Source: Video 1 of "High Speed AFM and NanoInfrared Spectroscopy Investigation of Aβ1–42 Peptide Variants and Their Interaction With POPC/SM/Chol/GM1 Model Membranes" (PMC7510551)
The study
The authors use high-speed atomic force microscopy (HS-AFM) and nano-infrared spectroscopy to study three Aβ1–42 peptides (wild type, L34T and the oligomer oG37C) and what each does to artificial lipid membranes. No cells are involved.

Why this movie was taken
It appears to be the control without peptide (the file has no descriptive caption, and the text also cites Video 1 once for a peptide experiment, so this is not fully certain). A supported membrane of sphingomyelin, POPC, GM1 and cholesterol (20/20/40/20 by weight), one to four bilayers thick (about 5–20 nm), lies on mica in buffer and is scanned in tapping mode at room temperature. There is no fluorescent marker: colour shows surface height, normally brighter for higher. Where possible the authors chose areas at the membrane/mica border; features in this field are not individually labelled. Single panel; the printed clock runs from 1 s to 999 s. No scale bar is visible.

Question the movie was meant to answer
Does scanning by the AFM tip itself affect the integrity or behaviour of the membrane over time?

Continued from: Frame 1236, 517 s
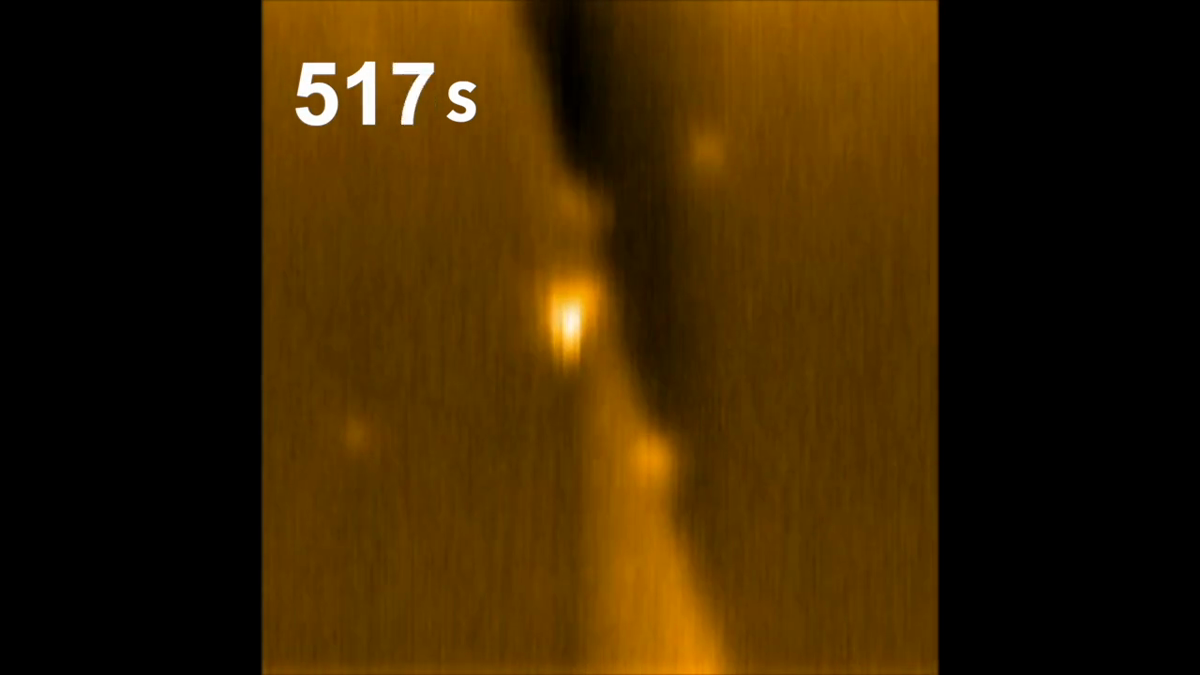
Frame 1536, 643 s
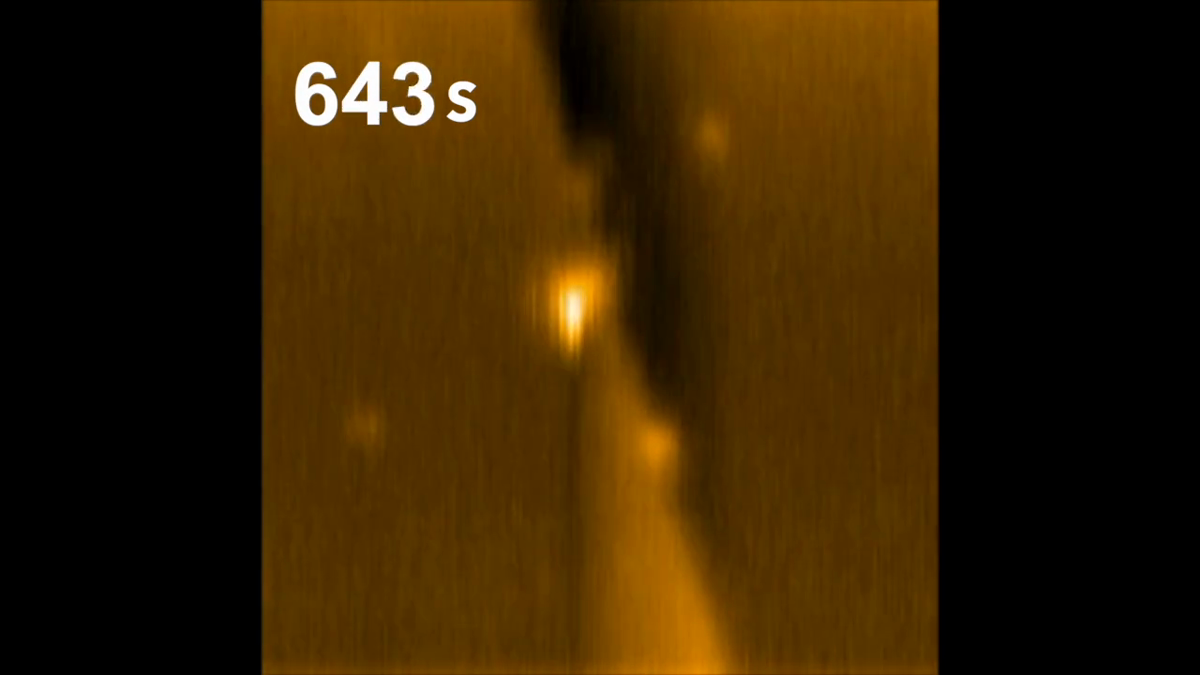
The membrane keeps its balance between adhesion and line tension for another two minutes: the main rim, both border particles and the faint particle on the lower ground drift together, with almost no change in spacing. The faint particle on the sheet wavers slightly against them, too little to show sliding.

The shoulder above the upper particle is still the restless part. The lobe of 517 s does not persist: it looks flatter at 537 s, ragged at 559 and 579 s, nearly smooth at 601 s, then stands out weakly at 621 s. By 643 s it is a narrow, stepped ledge, with the rim set back between it and the particle. Such reversals favour a loosely held flap or scrap, perhaps moved by tapping. Averaged over these two minutes, though, the rim at the shoulder lies about 1% of the field width farther out than between 60 and 111 s, more than the rim elsewhere, so a little lipid may have stayed beneath the fluctuation. Brief flecks beside the rim lower down at 537 s fit loose lipid too, though poor tip tracking could contribute. After nearly eleven minutes of scanning, no hole is visible.

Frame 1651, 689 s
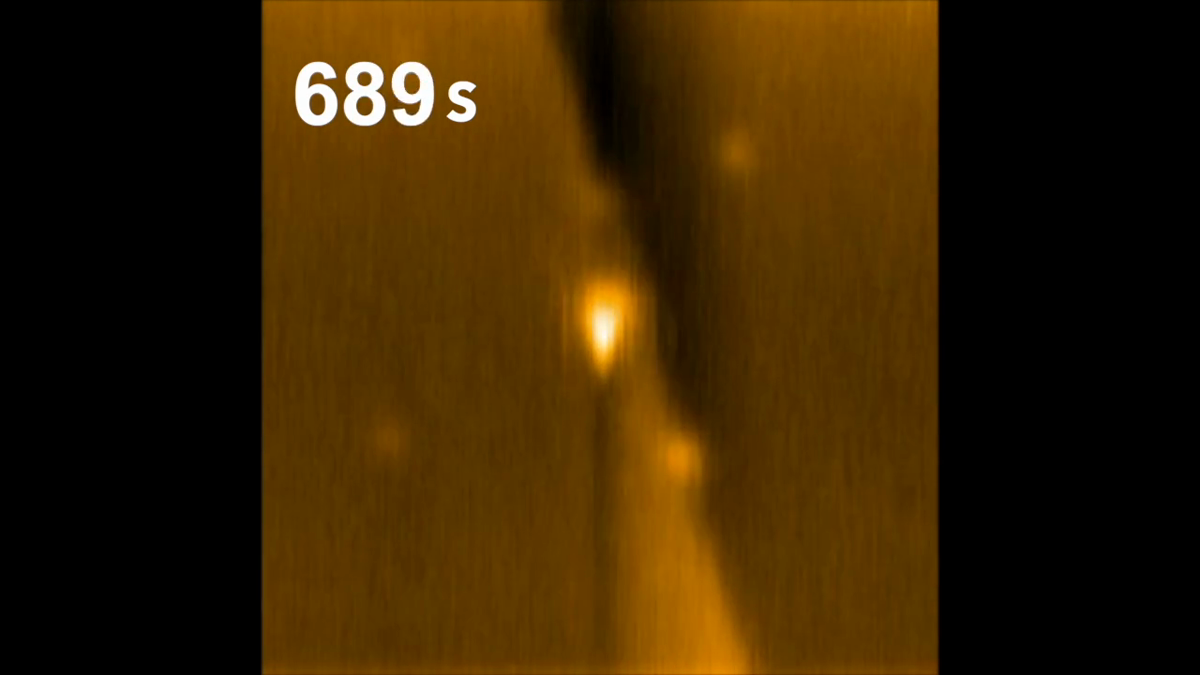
The membrane edge has straightened beside the upper particle: the stepped ledge of 643 s is gone, and by 689 s a nearly continuous rim runs past the shoulder to the lower border particle. The strip there is slightly wider even after drift, so loose lipid may have filled the recess, with line tension drawing the rim straight.

It did not get there steadily. The recess was already mostly filled at 649 s, the shoulder sent out a small ragged projection at 666 s, drew in by 674 s, and had a hooked fleck just off it at 683 s before smoothing within six seconds. Those quick reversals again suggest a tethered scrap or flap, perhaps stirred by the tip, so the present smooth edge may be just another phase.

Elsewhere, the rim, lower border particle and faint particle on the low ground drift together. The membrane shows no hole or general retraction, so any effect of tapping remains local.

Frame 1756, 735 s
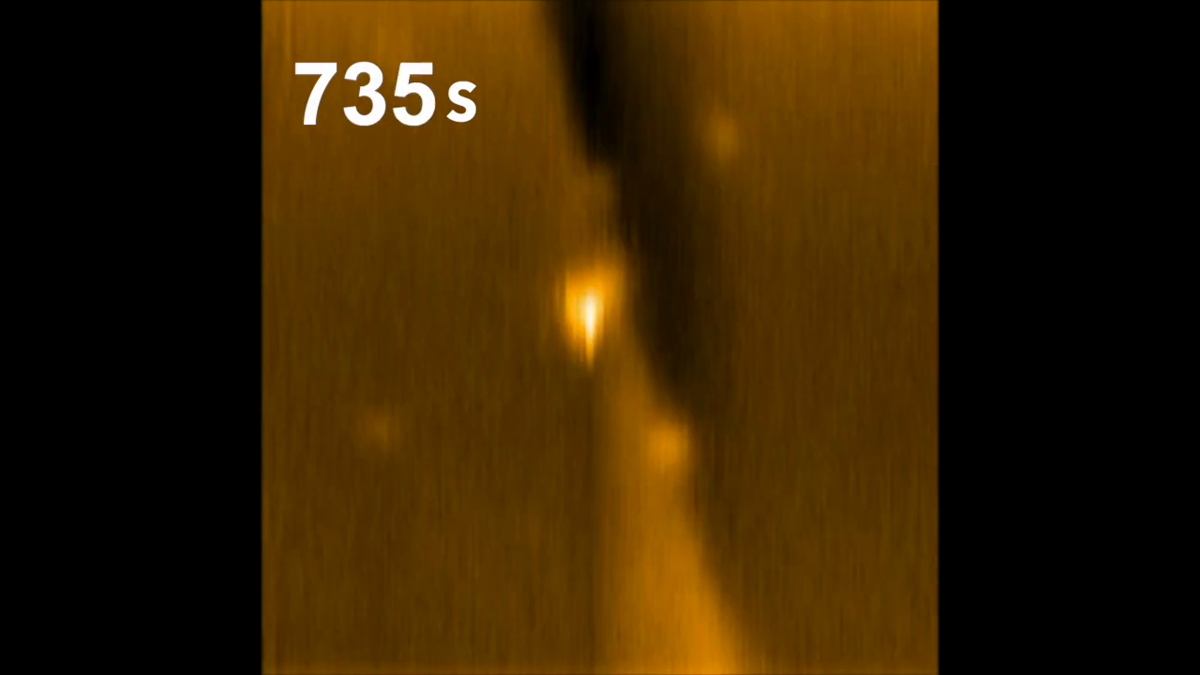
The membrane has lost the filled strip beside the upper particle, so the straight rim at 689 s was only a passing phase. Between the two border particles the edge now curves inward, closer to the upper particle than drift explains, and the shoulder above again stands out as a small step. The recess began to show by 704 to 713 s. At 726 s the stretch between shoulder and upper particle had filled into a smooth bulge, then stepped back within nine seconds.

Lipid fused into the bilayer should not leave so readily, so this again favours a tethered flap or scrap, perhaps stirred by the tip. The upper particle's peak splits at 726 s, just as the neighbouring rim bulges, then is single again. A soft particle may be rocking with the flap, or poor tip tracking may distort both.

Elsewhere the rim and the other particles shift together, with no hole or general retraction, so adhesion still holds the sheet.

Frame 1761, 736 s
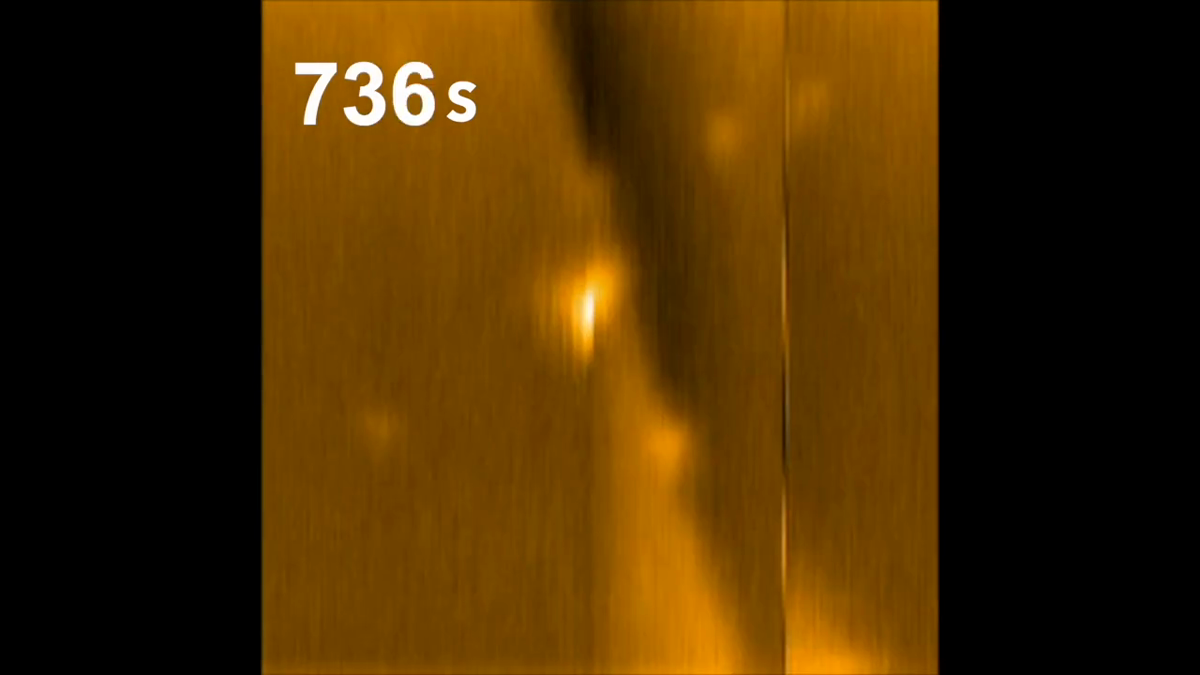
The membrane probably has not changed here. What looks like new lipid beyond the edge is best read as the same membrane imaged twice. Scanning appears to cross the field from the sheet side, and partway over the lower ground one disturbed scan line marks an abrupt jump. Beyond it, a second faint particle appears near the familiar one, while a raised patch with a sloping border resembles the main sheet. Both are displaced in roughly the same direction from their originals, as expected if the scan area was shifted mid-frame, perhaps to correct drift. The patch's shallower slope does not match the rim exactly, but stage settling after the jump could skew it. Truly new lipid remains possible, and the next frame should decide.

Before the jump, the rim, step and border particles keep their arrangement, with only a small change in the upper particle's shape. No hole or retraction follows, so this disturbance is not evidence of tip damage.

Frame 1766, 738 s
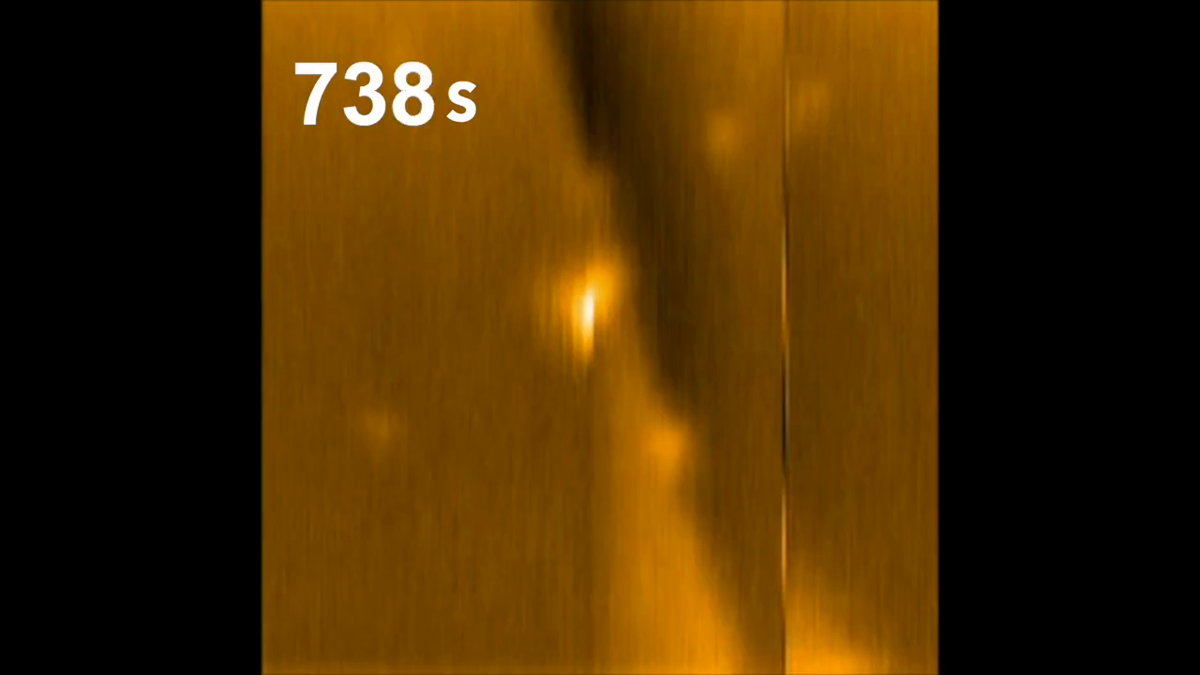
This frame gives no new information about the membrane. The clock has advanced two seconds, but the picture appears to be the same scan held over: the rim, the step above the upper particle, both border particles and even the fine scan streaks and the disturbed line all match those at 736 s. A fresh pass would almost certainly differ in its noise, and the restless flap beside the upper particle has often changed within several seconds, so this stillness should not be read as the lipid having settled.

The test I expected from this frame therefore has to wait. The raised patch beyond the disturbed line is still probably the same sheet imaged twice after a mid-scan shift, with new lipid on the lower ground less likely. The next genuinely new scan should show whether the patch persists as a separate piece of membrane or whether the familiar rim simply reappears displaced.

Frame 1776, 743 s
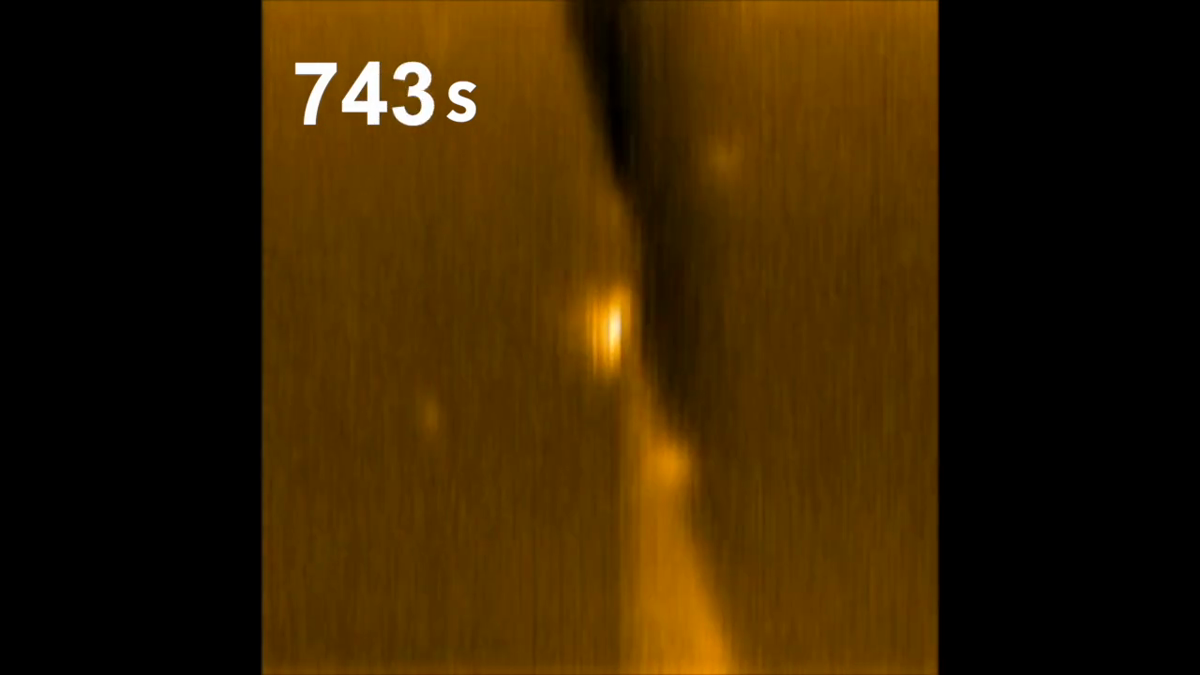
The membrane gained no lipid beyond its edge. By 740 s the raised patch and second faint particle are gone, and the familiar rim and all the particles reappear displaced in the direction the duplicates indicated. This confirms that the same sheet was imaged twice when the scan area shifted.

The rim looks steeper at 743 s and the particles closer together across it, yet this is not the sheet rotating or contracting. The faint particle on the sheet, reached early in the scan, still lies near its 741 s place, while the rim and everything beyond it have jumped back most of the way toward where they were before 736 s. The scan area was therefore probably moved back while the tip was crossing the sheet, squeezing the picture between those points.

The loose shoulder above the upper particle is still restless: it stands out as a small lump at 740 and 741 s, then draws in by 743 s. The particle now sits almost at the rim, perhaps more than distortion explains, so the tethered flap may have withdrawn again. No hole or sign of general retraction accompanies this, so adhesion still appears to hold the sheet.

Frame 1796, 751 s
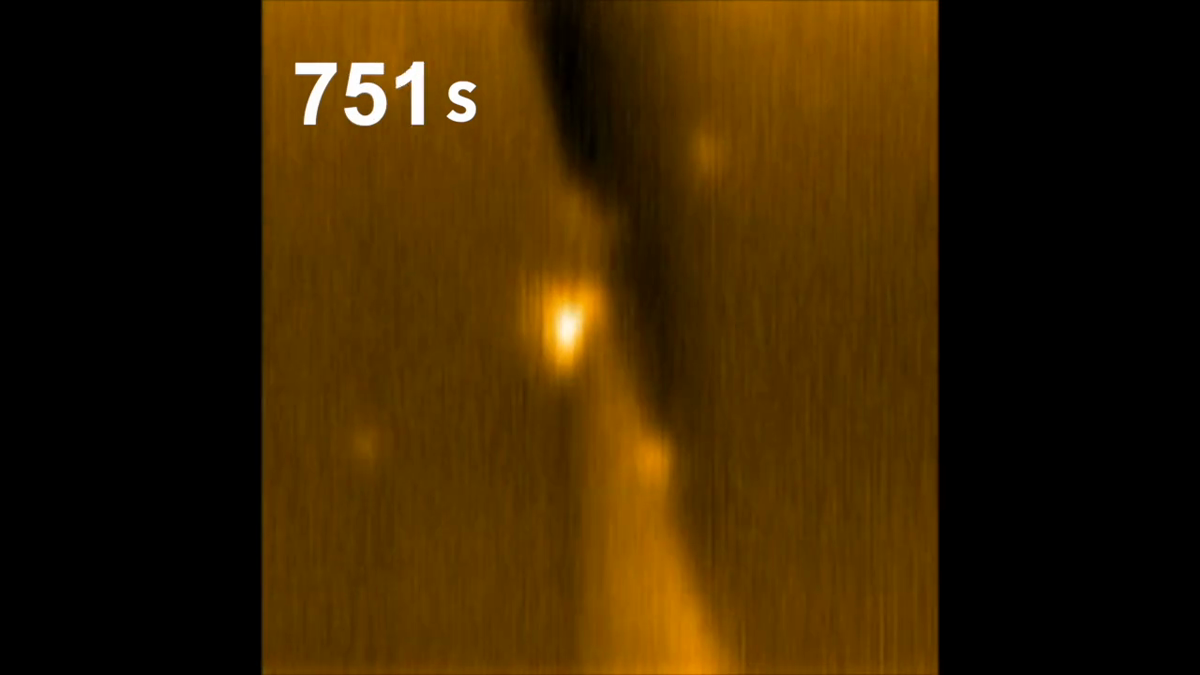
The membrane is keeping its overall shape as the scanner settles: by 746 s the rim is less steep and the particles have spread apart again along the slow-scan direction. That quick recovery supports the view that the compressed look at 743 s was distortion, not contraction of the sheet. Since then the main rim, lower border particle and faint particle on the low ground move together with drift, so the adhered edge still holds.

The upper particle sits clearly behind the rim again, by more than the restored spacing alone seems to explain, so the loose strip beside it has probably swung back out. The shoulder above is a small lump at 746 s, slopes more evenly at 750 s, then juts out weakly at 751 s, continuing its reversible flexing. The particle's split peak becomes single and broader over the same period, fitting a soft vesicle or aggregate rocking under the tip, though tracking could contribute. No hole appears.

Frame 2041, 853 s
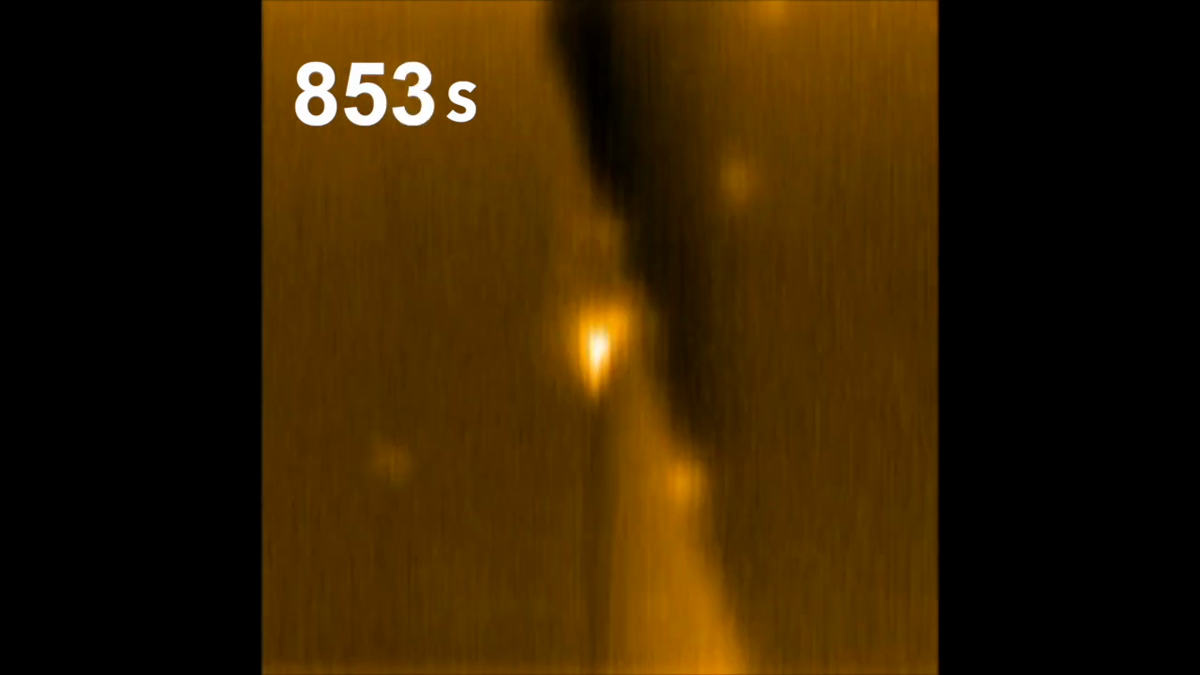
The membrane remains balanced between adhesion and line tension. Over these 100 seconds the main rim, both border particles and the faint particles on either side keep nearly the same spacing, so there is still no sign of spreading or retraction. Most of their common displacement comes within a few scans between about 848 and 853 s, probably another repositioning of the scan. It also explains the raised particle just entering view over the lower ground, which need not be newly deposited lipid.

The loose strip beside the upper particle keeps changing. It is filled out at 785 s, drawn in at 803 and 820 s so that the particle sits almost at the rim, and outside the particle again at 837 and 853 s. The shoulder is flat at 785 s and stepped later. Samples this far apart cannot define a cycle, but lipid repeatedly found in similar positions fits a tethered flap better than steady gain or loss of bilayer.

The tip reports the edge less faithfully here: streaks cross the lower ground and the lower particle looks broader from about 750 s, regular ripples appear at 847 to 848 s, and the picture cleans up by 853 s. Part of the apparent flexing may therefore be tracking. No hole has opened after fourteen minutes of scanning.

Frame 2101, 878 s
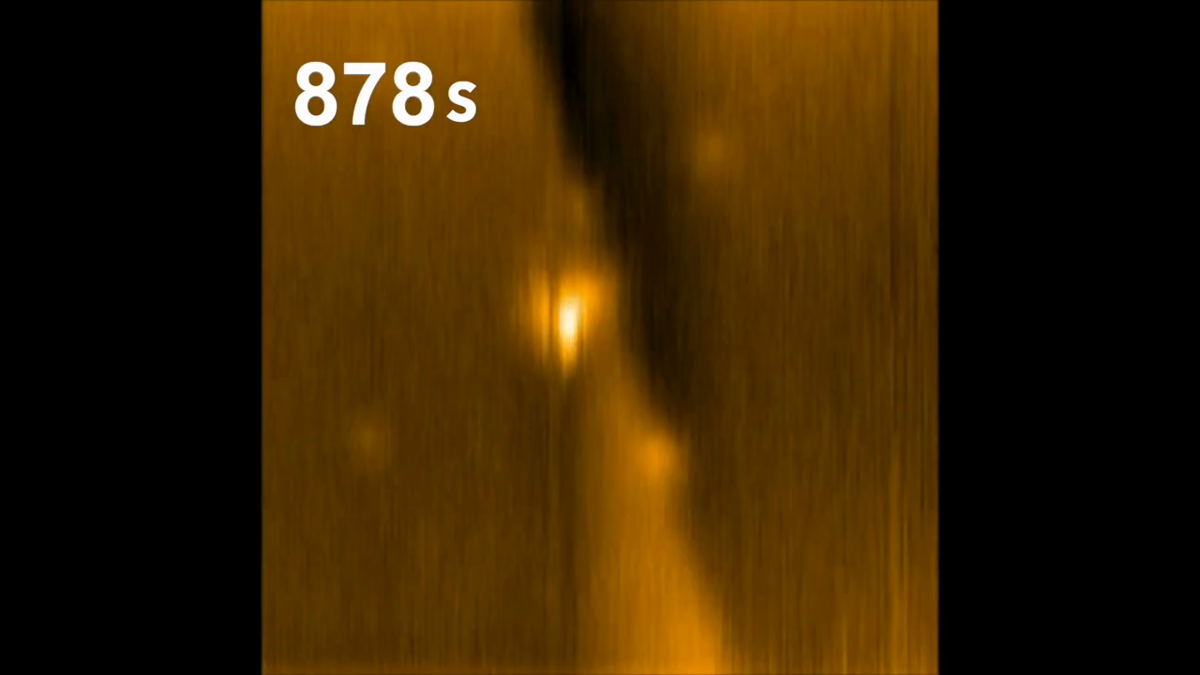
The membrane stays in balance between adhesion and line tension for these 25 seconds: the rim, both border particles and the faint particles on either side move together by nearly the same amount, which is drift. The raised particle that had just entered view over the lower ground slips out again with that drift, so this says nothing about lipid arriving or leaving.

The activity is at the upper particle. Its sheet-facing flank separates into a second lobe at 867 s, is less distinct at 870 and 873 s, and is separate again at 878 s. The split falls between neighbouring scan lines, so a soft vesicle or aggregate may be rocking or deforming between tip passes. However, streaks return over the lower ground from 867 s, stronger than in the previous interval, and the faint particle there looks broader too, making unstable tip tracking the stronger alternative.

The loose strip beside the particle narrows only slightly, and the shoulder weakens at 862 s before standing out again, both within their earlier range. No hole opens.

